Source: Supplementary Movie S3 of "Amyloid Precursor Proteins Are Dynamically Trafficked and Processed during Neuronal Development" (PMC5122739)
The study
The authors follow where APPL, the single insect relative of human APP, and its cleavage fragments are located in developing and mature neurons of Manduca and Drosophila, using antibodies and fluorescently tagged proteins.

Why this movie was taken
It is one of several live recordings of dissociated Drosophila CNS neurons in primary culture. It shows a small cluster about 8 days after plating, expressing double-tagged APPL under elav-GAL4 (all neurons). GFP (green) is on the N-terminal, extracellular end; mRFP (red) is on the C-terminal, intracellular end. Green alone is read as N-terminal fragments, red alone as C-terminal fragments, and yellow (both tags together) as uncut protein. Single merged panel, no untreated or mutant comparison. No scale bar or clock; the methods give one image every 2 s for cultured neurons, but the interval in this file is not confirmed.

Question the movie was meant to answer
How are the two ends of APPL distributed in the cell bodies and processes of these neurons, together or apart, and do the labelled vesicles move?

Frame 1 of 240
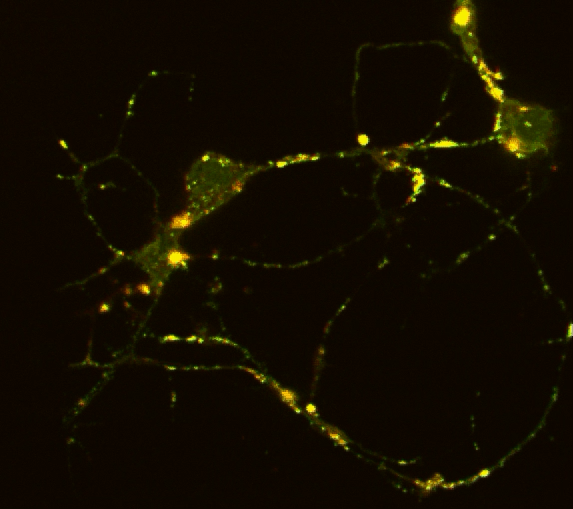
These are *Drosophila* CNS neurons that have regrown a branched network of neurites after about eight days in culture, all driven to make double-tagged APPL. APPL is a single-pass membrane protein made in the cell body. From other work, it passes through the ER and Golgi; its mammalian relative APP is carried outward in axons by kinesin-1 (PMC3889811). Secretases can cut it, freeing the GFP-tagged ectodomain from the mRFP-tagged C-terminal part, so the movie asks whether the two ends travel together and which carriers move.

At the start, the neurons carry the two ends of APPL together almost everywhere. Large deposits at the margins of the cell bodies, in swellings along thicker neurites and near junctions are rich in both tags. The diffuse pool in the cell bodies, probably ER and other membranes, and the dim beads of the thin distal neurites hold GFP and mRFP in nearly the same proportion as the deposits. This fits uncut protein reaching far from the soma, although both fragments in one compartment would look alike. Small mRFP-weighted spots flank some deposits and lie near the left-hand cell bodies. Those could hold C-terminal fragments, or be acidic organelles that quench luminal GFP. One frame cannot show which puncta are moving and which are stored.

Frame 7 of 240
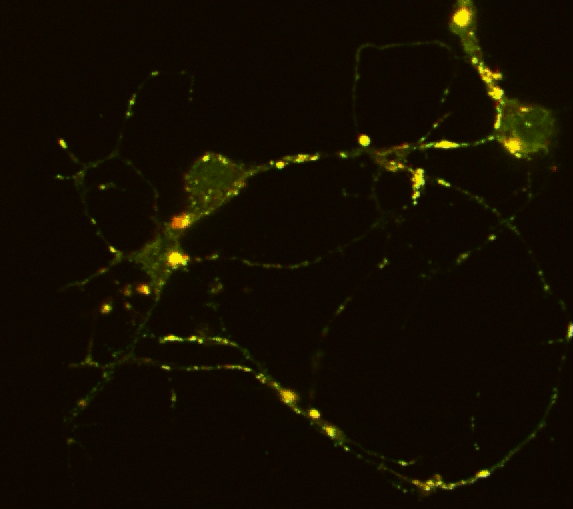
The neurons are moving some of their APPL while most of it stays in place, the first sign of which compartments are mobile. On the thick lower neurite, the round deposit at the base of the side branch creeps steadily along the shaft, while the next deposit moves toward it and becomes more compact, so the gap between them narrows. Both tags stay together in each. Opposite directions within one neurite fit vesicles or larger organelles carried by kinesin and dynein, although slow shifting of the neurite or branch could contribute.

Nearby, an mRFP-rich carrier at the bend appears to slide toward the left-hand cell bodies, possibly returning C-terminal fragments or uncut APPL in an acidic organelle. The soma deposits and most distal beads barely move, suggesting docked or stored material. The side branch's abrupt dimming and one soma deposit's turn toward mRFP both appear only in the last frame, so a focus change is as likely as fresh cleavage or transport.

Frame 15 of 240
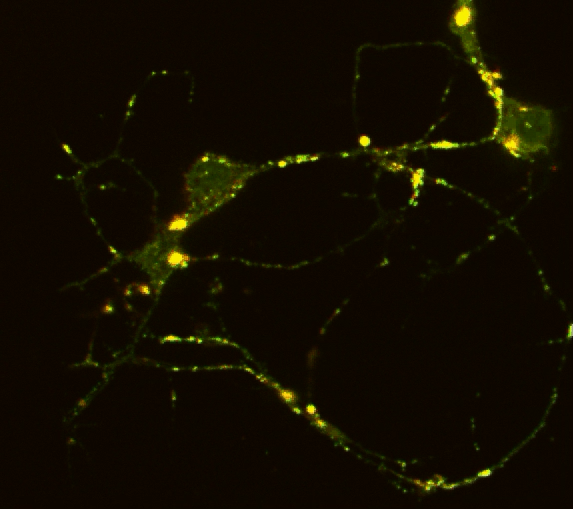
The neurons are now moving one large APPL carrier through the lower neurite. The deposit beyond the branch base travels steadily toward the round one, presumably toward the left-hand cell bodies, and leaves a dim swelling behind. Cargo leaving a swelling suggests motor-driven transport, probably by dynein, of a large endosome-like organelle. Both tags travel with it, so it holds uncut APPL or both fragments in one compartment.

The round deposit instead makes one abrupt shift and then stops, while the adjoining side branch shifts too, so this was probably a tug on the neurite rather than transport. For a moment its mRFP sits ahead of its GFP, but the tags rejoin at once; recording the channels in sequence during the jump explains this better than APPL separating. The soma deposit likewise regained balanced GFP, arguing against fresh cleavage.

At the upper-left neurite tip, a bead holding both tags creeps inward. Most other puncta stay put, consistent with docked or stored APPL.

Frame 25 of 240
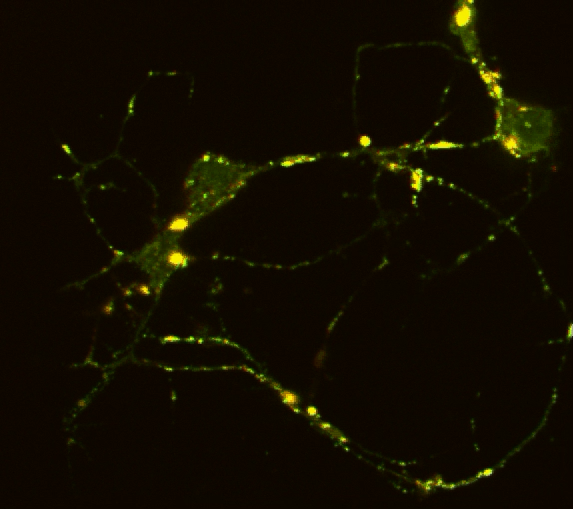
The large APPL carrier in the lower neurite is giving off a smaller one. Midway through, a double-tagged spot separates from the carrier's outer side and crosses the dim swelling within about two images, its mRFP ahead of its GFP in the direction of travel. It then halts near the swelling's far end and only creeps. A fast run followed by a stop fits motor-driven transport, and the rejoined tags fit channels recorded in sequence. The parent carrier drifts back from the round deposit in the same direction, so my earlier reading of sustained inward transport was too strong.

Near the junction, the irregular deposit becomes more compact, while small puncta fill the gap between it and the right-hand neurite. APPL vesicles have probably moved into that process, although a shifting branch could produce the same pattern. GFP and mRFP, offset at the deposit's edges at first, overlap better later, again pointing to recording lag rather than cleavage.

On the neurite leaving the left-hand cell body, a double-tagged bead stays still, then in the last frames joins the elongated group farther along. The side branch sways sideways with its mRFP-weighted swelling, which is movement of the neurite. Soma deposits remain in place.

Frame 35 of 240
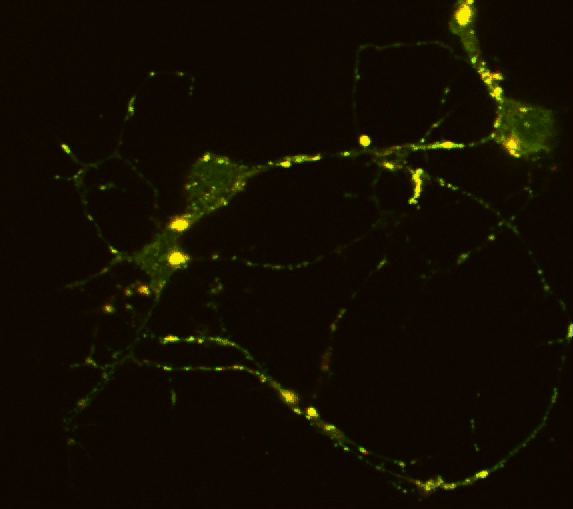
The neurons are stretching some APPL stores out along their neurites and sending one carrier off at speed. Below the junction, the irregular deposit extends into its short tail until the separate beads form one nearly continuous strand. Vesicles or a tubular organelle have probably spread along the process, although a process bending into the focal plane would look similar. The puncta bridging it to the right-hand neurite fade as the gap reopens, so my earlier inference that vesicles had moved into that neurite is weakened.

In the lower neurite, the small spot at the far end of the swelling creeps at first, then runs quickly outward, away from the round deposit. A pause followed by a run fits motor-driven transport. Its mRFP leads its GFP in the direction of travel, as expected if the channels are recorded in sequence, so cleavage is not needed. Farther along, a double-tagged bead edges toward the cluster at the bend. Soma deposits stay put.

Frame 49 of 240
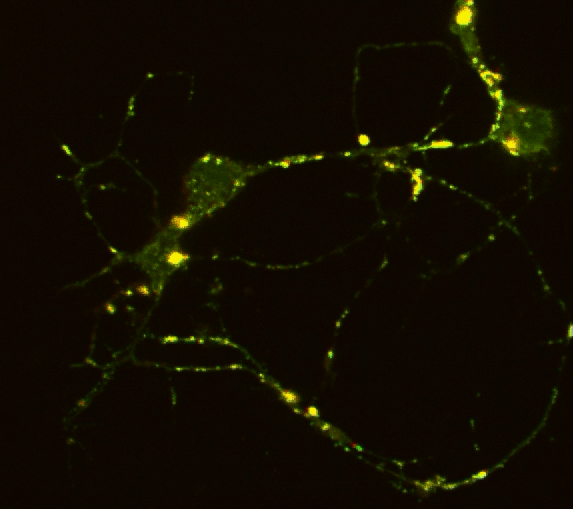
The neurons are shuttling APPL carriers over short distances, mostly back and forth, with both tags still together. On the upper neurite, the elongated deposit between the junction and the right-hand cell body creeps gradually away from that soma and draws into a shorter, thicker mass, probably as motors gather several vesicles or one large organelle. Below the junction, the strand pulls in, its tail breaking into beads, and then partly re-extends. This reversal argues against lasting spread of APPL along the process, as I suggested earlier, and fits a flexing process or a remodelling organelle.

In the lower neurite, the large carrier again edges toward the round deposit, leaving a dim swelling. The spot that ran outward earlier finishes its run and then waits at one place for most of the interval. At the very end it shows mRFP ahead on the soma-facing side, the reverse of its outward run, so the same carrier is probably turning back.

In the side branch, a double-tagged bead emerges at the mRFP-weighted swelling and shifts toward the junction, so that site is not purely a C-terminal fragment store. Soma deposits stay anchored.

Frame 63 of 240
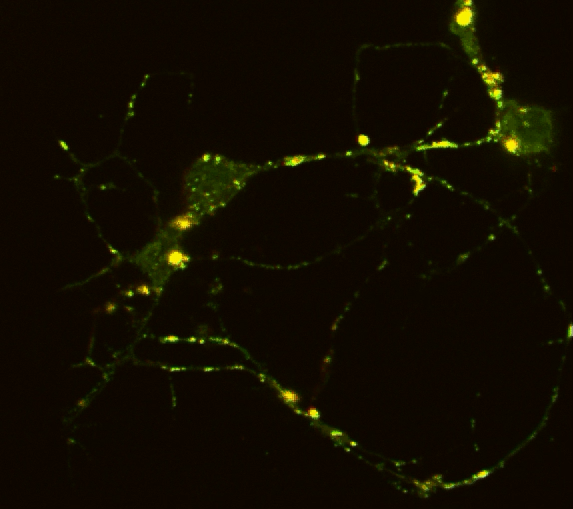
The neurons are sending small APPL carriers out of a larger store. Below the junction, the deposit's tail breaks into separate beads. These step down the process and by the end lie well beyond the deposit, while its main body thickens and reaches back toward the junction puncta. Shedding from one end fits vesicles departing, or a tubular organelle dividing, better than the simple flexing I favoured before.

On the upper neurite, the group near the left-hand soma gathers into one compact mass. The deposit nearer the right-hand soma lengthens again, so its earlier compaction was not lasting.

In the lower neurite, the spot that had turned back completes a quick inward run to the swelling's far end, close to where it had set out, and halts there with its tags overlapping, which supports a recording lag rather than cleavage. One carrier has thus run both ways on one track, as expected if kinesin and dynein act on the same cargo. The large carrier slips slowly outward, into the swelling.

The side branch dims late and turns mRFP-weighted, but it may be leaving focus. Soma deposits stay anchored.

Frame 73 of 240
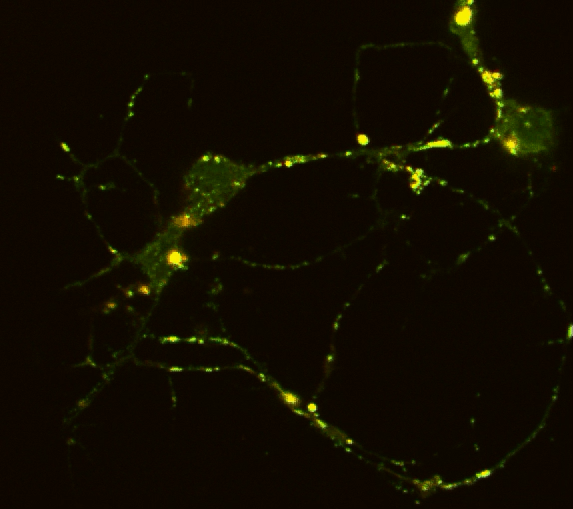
The neurons are pulling the large APPL carrier in the lower neurite out of its swelling again, toward the round deposit. The carrier hardly moves at first, then advances in the second half and draws out along the shaft, leaving the swelling dim. This is its third inward run, with outward drifts between them, and suggests an organelle held between opposing motors, dynein probably winning for now. Its tags stay together. The round deposit meanwhile shifts sideways off the shaft toward the side branch. The branch moves too, so tension on the branch is likelier than transport, though entry into its base is possible.

The side branch's beads regain GFP alongside mRFP, so their earlier mRFP-weighted look was probably focus rather than cleavage.

On the upper neurite, the mass near the left-hand soma separates into smaller beads, so that gathering was temporary and probably a loose cluster of vesicles. The deposit below the junction likewise breaks into distinct puncta, while the bead shed earlier stays near its place. Soma deposits do not travel; the one between the left-hand cell bodies dims in both tags, GFP somewhat more, as it would on leaving focus.

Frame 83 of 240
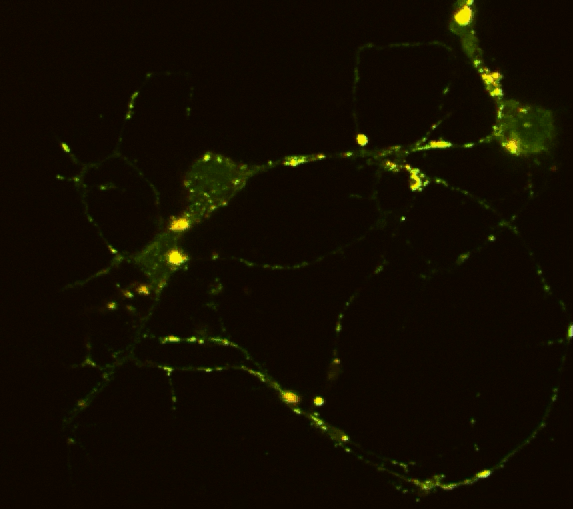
The side branch is drawing the round APPL deposit farther off the lower neurite. The deposit jumps abruptly, with mRFP briefly ahead of GFP in the direction of travel. The tags then rejoin, and it creeps on, which again fits channels recorded in sequence during motion rather than cleavage. The branch sways the same way, so tension remains likely. The deposit also closes on the branch's nearest bead, so sway alone does not explain it. It has probably entered the branch base, or the branch segment is shortening.

In the lower neurite, the large carrier now looks like several smaller puncta, perhaps clustered vesicles. The spot at the swelling's far end moves slightly soma-ward.

Between the left-hand cell bodies, the mRFP-weighted deposit suddenly regains GFP and its bright part shifts slightly. This reversibility argues against cleavage; focus or a neighbouring double-tagged compartment is likelier. On the upper neurite, beads near the left-hand soma regroup, supporting a loose vesicle cluster.

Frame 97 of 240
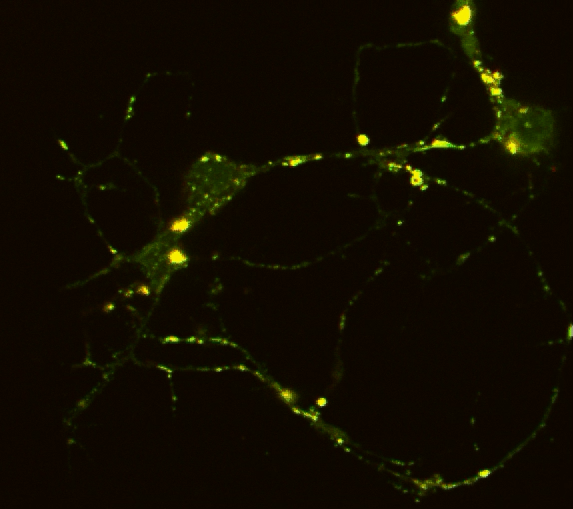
The neurons are delivering APPL from the side branch into the lower neurite. A double-tagged bead beside the branch's mRFP-weighted swelling moves slowly at first, then runs down the branch with mRFP ahead of weaker GFP. In one image its GFP is at the round deposit's branch-facing edge while its mRFP is already on the far side. In the next, a bead holding both tags lies between the deposit and the shaft, and it then reaches the strand of puncta there. The bead has therefore probably passed the round deposit without stopping, along a fine process joining branch and shaft. The growing offset while it is fast, and its loss afterward, fit a recording lag better than cleavage. It moves much farther than the branch sways, so this is probably motor-driven transport.

The large carrier's puncta shift soma-ward and draw into that short strand beside the shaft's oval deposit, dimming the swelling. The oval deposit dims in both tags and becomes more diffuse, probably by focus or rearrangement.

Below the junction, the deposit becomes compact and a bead separates from it, while a dimmer one steps away down the process. Soma deposits stay anchored.

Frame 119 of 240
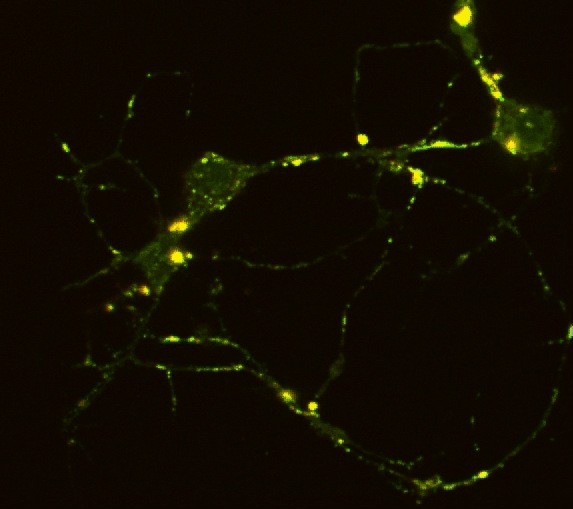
The neurons are moving APPL out from the junction along the process that leads into the side branch. The double-tagged bead shed earlier, long paused near the fork there, now travels on to the upper end of the side branch. Behind it, the deposit gives off a second, elongated carrier, which separates and then runs down the process, mRFP briefly ahead. These outward trips fit kinesin-driven vesicles if microtubules point away from the junction, which the movie does not show.

The round deposit goes back to the lower neurite. It stays still at first, moves quickly mid-interval with mRFP ahead of GFP, then settles beside the shaft with its tags rejoined. This reversal argues against lasting transport into the branch, as I suggested earlier. A thin strand from deposit to branch swelling suggests the two are tethered, so shifting tension probably moves it. The swelling regains GFP, so its mRFP weighting need not mean cleavage.

At the lower-left cell body, a small spot at the large deposit's edge ends as a distinct double-tagged bead beside it. A vesicle may be leaving the store, though it could have been docked there already. On the upper neurite, the deposit nearer the right-hand soma stretches into a strand again.

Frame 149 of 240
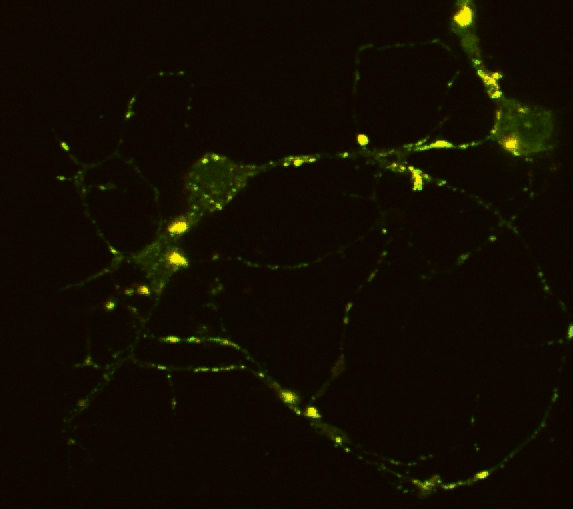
The neurons are sorting APPL carriers in opposite directions. Below the junction, the nearest bead climbs back and rejoins its deposit, while a dimmer bead just beyond it runs the other way, overtakes a bead paused near the upper end of the side branch, and continues into the branch. Opposite moves on one process fit individual motor-driven vesicles better than a swaying process.

In the lower of the two parallel neurites, a double-tagged bead leaves the group near the left-hand side twig and moves outward until it meets the middle string. On the thin neurite above the lower-left cell body, a bead leaves a long pause and travels away from that soma.

At the lower-left cell body, the small bead stays beside its deposit, its tags briefly offset, then disappears as the deposit grows a corner on that side. It has probably docked or fused, so my suggestion of a departing vesicle now looks wrong.

The round deposit edges toward the side branch, then reverses quickly and settles on the lower neurite's shaft, over the short strand of puncta, with both tags together. Varying tension still fits. In the swelling, a small bead runs inward from the far-end spot and creeps back to it.

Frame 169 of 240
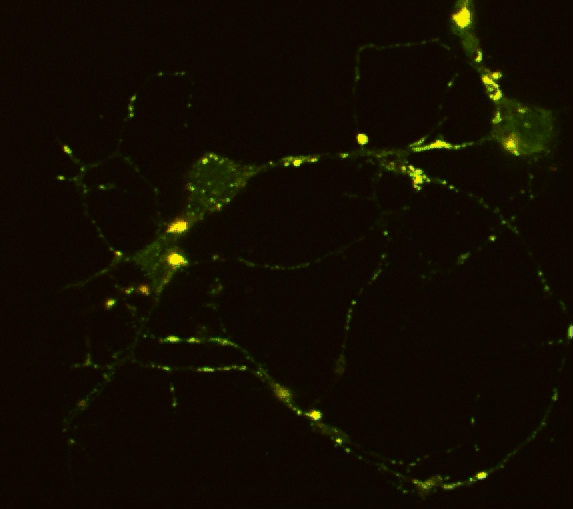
The neurons are separating two APPL stores in the lower neurite. The oval deposit creeps steadily soma-ward along the shaft, losing a large part of its brightness in both tags together, while the round deposit steps the other way early on and then stops. Slow drift against a single step suggests they are not one rigid unit: the drift may be dynein-driven, and the step probably a change in tension, since the side branch also shifts and its basal strand fades. Because mRFP dims along with GFP, the fading points to dispersal or a move out of focus rather than cleavage.

On the thin neurite above the lower-left cell body, the bead that had travelled away runs back toward the soma, turns, and runs out again, a back-and-forth that fits opposing motors on one carrier.

Below the junction, the compact deposit loosens late into separate puncta, again suggesting clustered vesicles. Above the right-hand soma, a distinct double-tagged bead stands out late, perhaps transported cargo. At the lower-left cell body, the deposit's corner is briefly a separate small knob again, so my suggested fusion was more likely temporary contact. The nearby spot dims and turns mRFP-weighted.

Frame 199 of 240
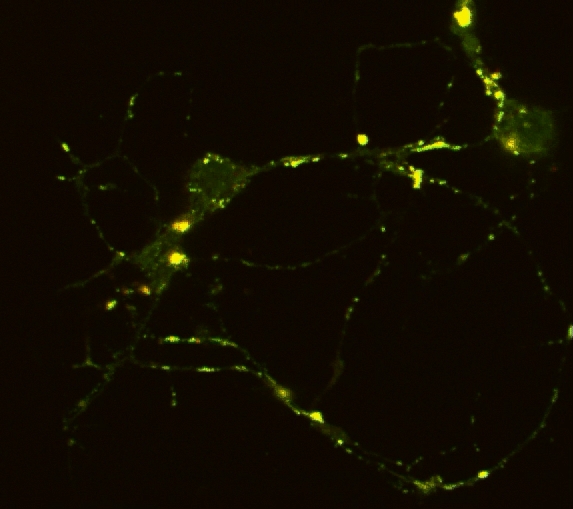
The right-hand neuron is moving a double-tagged APPL carrier along the neurite above its soma. The bead that stood out there last time, so possibly transported cargo, creeps steadily soma-ward until it lies just above the proximal cluster, with both tags together throughout. Steady one-way travel fits a motor-driven organelle, probably a dynein load if microtubules point outward here. The cluster itself breaks up, and its puncta now form a string along the soma's edge, as if stored vesicles were being spread out, though a tilt into focus could add to this.

On the thin neurite above the lower-left cell body, the shuttling bead waits far out for about half the interval, then runs back to its old pausing place and stops, so that spot probably holds carriers repeatedly.

On the upper neurite, the strand's end nearest the right-hand soma separates into a distinct bead. Below the junction, the loosened puncta draw back into a compact bar, so that loosening was temporary, as expected of a loose vesicle cluster.

In the lower neurite, the oval deposit stops drifting but stays dim in both tags. The side branch shifts and its mRFP-weighted basal strand reappears, yet the round deposit barely moves, so branch tension does not always displace it. Large soma deposits remain anchored.

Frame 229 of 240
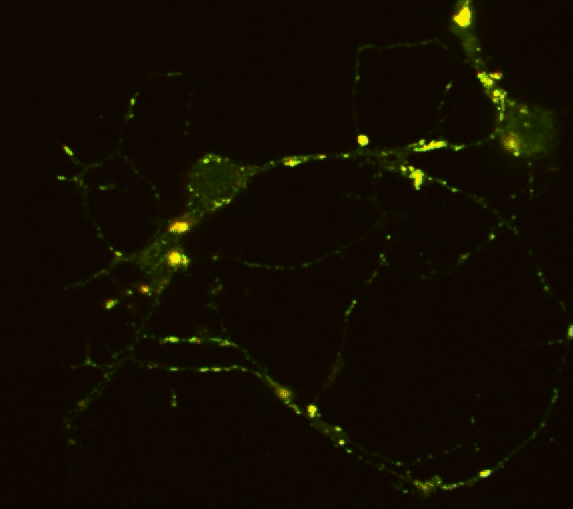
The neurons are sending a small APPL carrier across the lower neurite's dim swelling. A double-tagged bead leaves the puncta beside the round deposit, crosses the swelling outward with mRFP ahead, and reaches the spot parked at the far end. A bead then separates from that pair and stops beside it, so cargo halts at this site as it did earlier. Meanwhile the round deposit lifts off the shaft in two bouts: it pulls away, partly returns, then moves out farther. Repeated reversal still favours a tether under varying tension over motor-driven transport.

In the lower of the two parallel neurites, puncta near the right-hand fork spread soma-ward until the gap to the middle group nearly fills, while at the end a bead at the soma side starts outward. Above the lower-left cell body, the shuttling bead leaves its pausing place again and runs outward toward the fork.

Above the right-hand soma, the bead that had crept soma-ward merges with the upper part of the cluster, while the string along the soma's edge persists through most of the interval, so the spreading was not simply undone. The bar below the junction loosens and partly regathers. The oval deposit stays dim without travelling, and the large soma deposits stay anchored, probably as stored APPL.

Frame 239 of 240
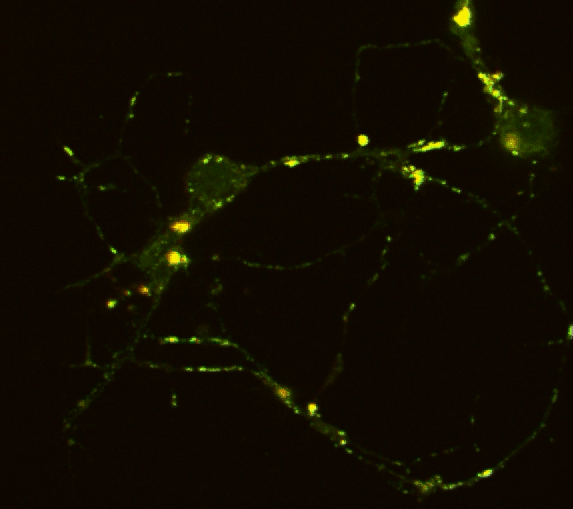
The neurons are still carrying small APPL vesicles along thin neurites as the recording ends. In the lower of the two parallel neurites, a double-tagged bead runs outward from the soma side, slows, and stops just short of the middle string, whose puncta had been spreading the opposite way. Opposite movements within one neurite fit vesicles with opposing motors. On the thin neurite above the lower-left cell body, the shuttling bead arrives near the distal fork, while the double-tagged deposit at the neurite's base slips outward and joins its neighbour. On the upper neurite, a bead moves out of the group near the left-hand soma toward the junction.

The round deposit stays almost still, with no further bout of lifting. Above the right-hand soma, the string along the soma's edge breaks into scattered puncta, as expected of loosely clustered vesicles.

Large soma deposits remain anchored. Soma deposits, travelling beads and thin neurites have all kept both tags together, so they probably hold uncut APPL or co-packaged fragments. The whole field now looks more GFP-weighted than at the start because mRFP has faded everywhere, as bleaching would do, so this does not report N-terminal fragments. The movie never clearly shows cleavage occurring.

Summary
These neurons make tagged APPL in their cell bodies, hold much of it in large, anchored deposits, and carry smaller amounts along their neurites, probably on microtubule motors. The file shows 120 distinct images, each twice, so at 2 s per image (unconfirmed) it covers about 4 min.

Movement was mostly short, intermittent and reversible. In the lower neurite a spot left the large carrier and crossed the swelling (frames 19-23), ran farther out (31-37), waited and came back (47-51). The carrier itself made three inward runs, then broke into puncta (73-97). Below the junction, the deposit shed beads that travelled down the process into the side branch (57-155), while another bead climbed back (121-131). A bead ran down the side branch, past the round deposit and onto the lower neurite's shaft (83-97). Another shuttled repeatedly above the lower-left soma (127-235). One crept soma-ward above the right-hand soma (169-199). The round deposit moved off the lower neurite and back (73-149, again by 229), more likely through tension than transport. The lower neurite's parent cell cannot be traced with certainty, so "soma-ward" there means toward the left-hand cell bodies.

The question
The two ends of APPL are distributed together in cell bodies, deposits, travelling beads and thin neurites alike, consistent with mostly uncut protein or with fragments packaged together. GFP and mRFP patterns match closely throughout, much more closely than in the study's two companion cultures, where many single-tag vesicles stand out. Thin neurites are not clearly enriched in N-terminal fragments: at the start their tag balance is close to that of the cell bodies, and the later GFP tint follows fading of mRFP across the field. A few small spots and the side-branch swelling are mRFP-weighted, through C-terminal fragments, focus or GFP quenching. Offsets during fast movement reflect sequential channel recording, since mRFP sits where the cargo is about to go.

Labelled vesicles clearly move, in both directions (19-51, 83-97, 121-149, 209-239), though most large deposits stay. Cleavage itself is never seen.

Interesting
1. Some deposits look mRFP-weighted for a while: between the left-hand cell bodies (67-79), and near the lower-left soma (from 157). Both tags dim, GFP more, so focus is likelier than cleavage; luminal acidity, which dims GFP in other work (PMC4207750), could add to it. Confidence: low. Test: z-stacks with a pH-insensitive N-terminal tag, LysoTracker and bafilomycin.

2. The round deposit repeatedly leaves and returns to the shaft, with a strand to the side branch sometimes visible (109-155), and a vesicle passes it between branch and shaft (91-97). It may be a varicosity tethered to a contractile branch, although by 199 the branch moves without it. Confidence: moderate for displacement, low for mechanism. Test: membrane and actin labels, severing the branch, and myosin inhibition.

3. Carriers keep stopping at the same place at the far end of the lower neurite's swelling: after outward runs (19-31, 209-219), after a return (47-51), and after a short trip inward (137-147). It could be a docking site or a gap in the microtubules. Confidence: moderate for the repeated stops, low for the cause. Test: microtubule and Rab markers with photoactivated APPL, and kinesin or dynein knockdown.

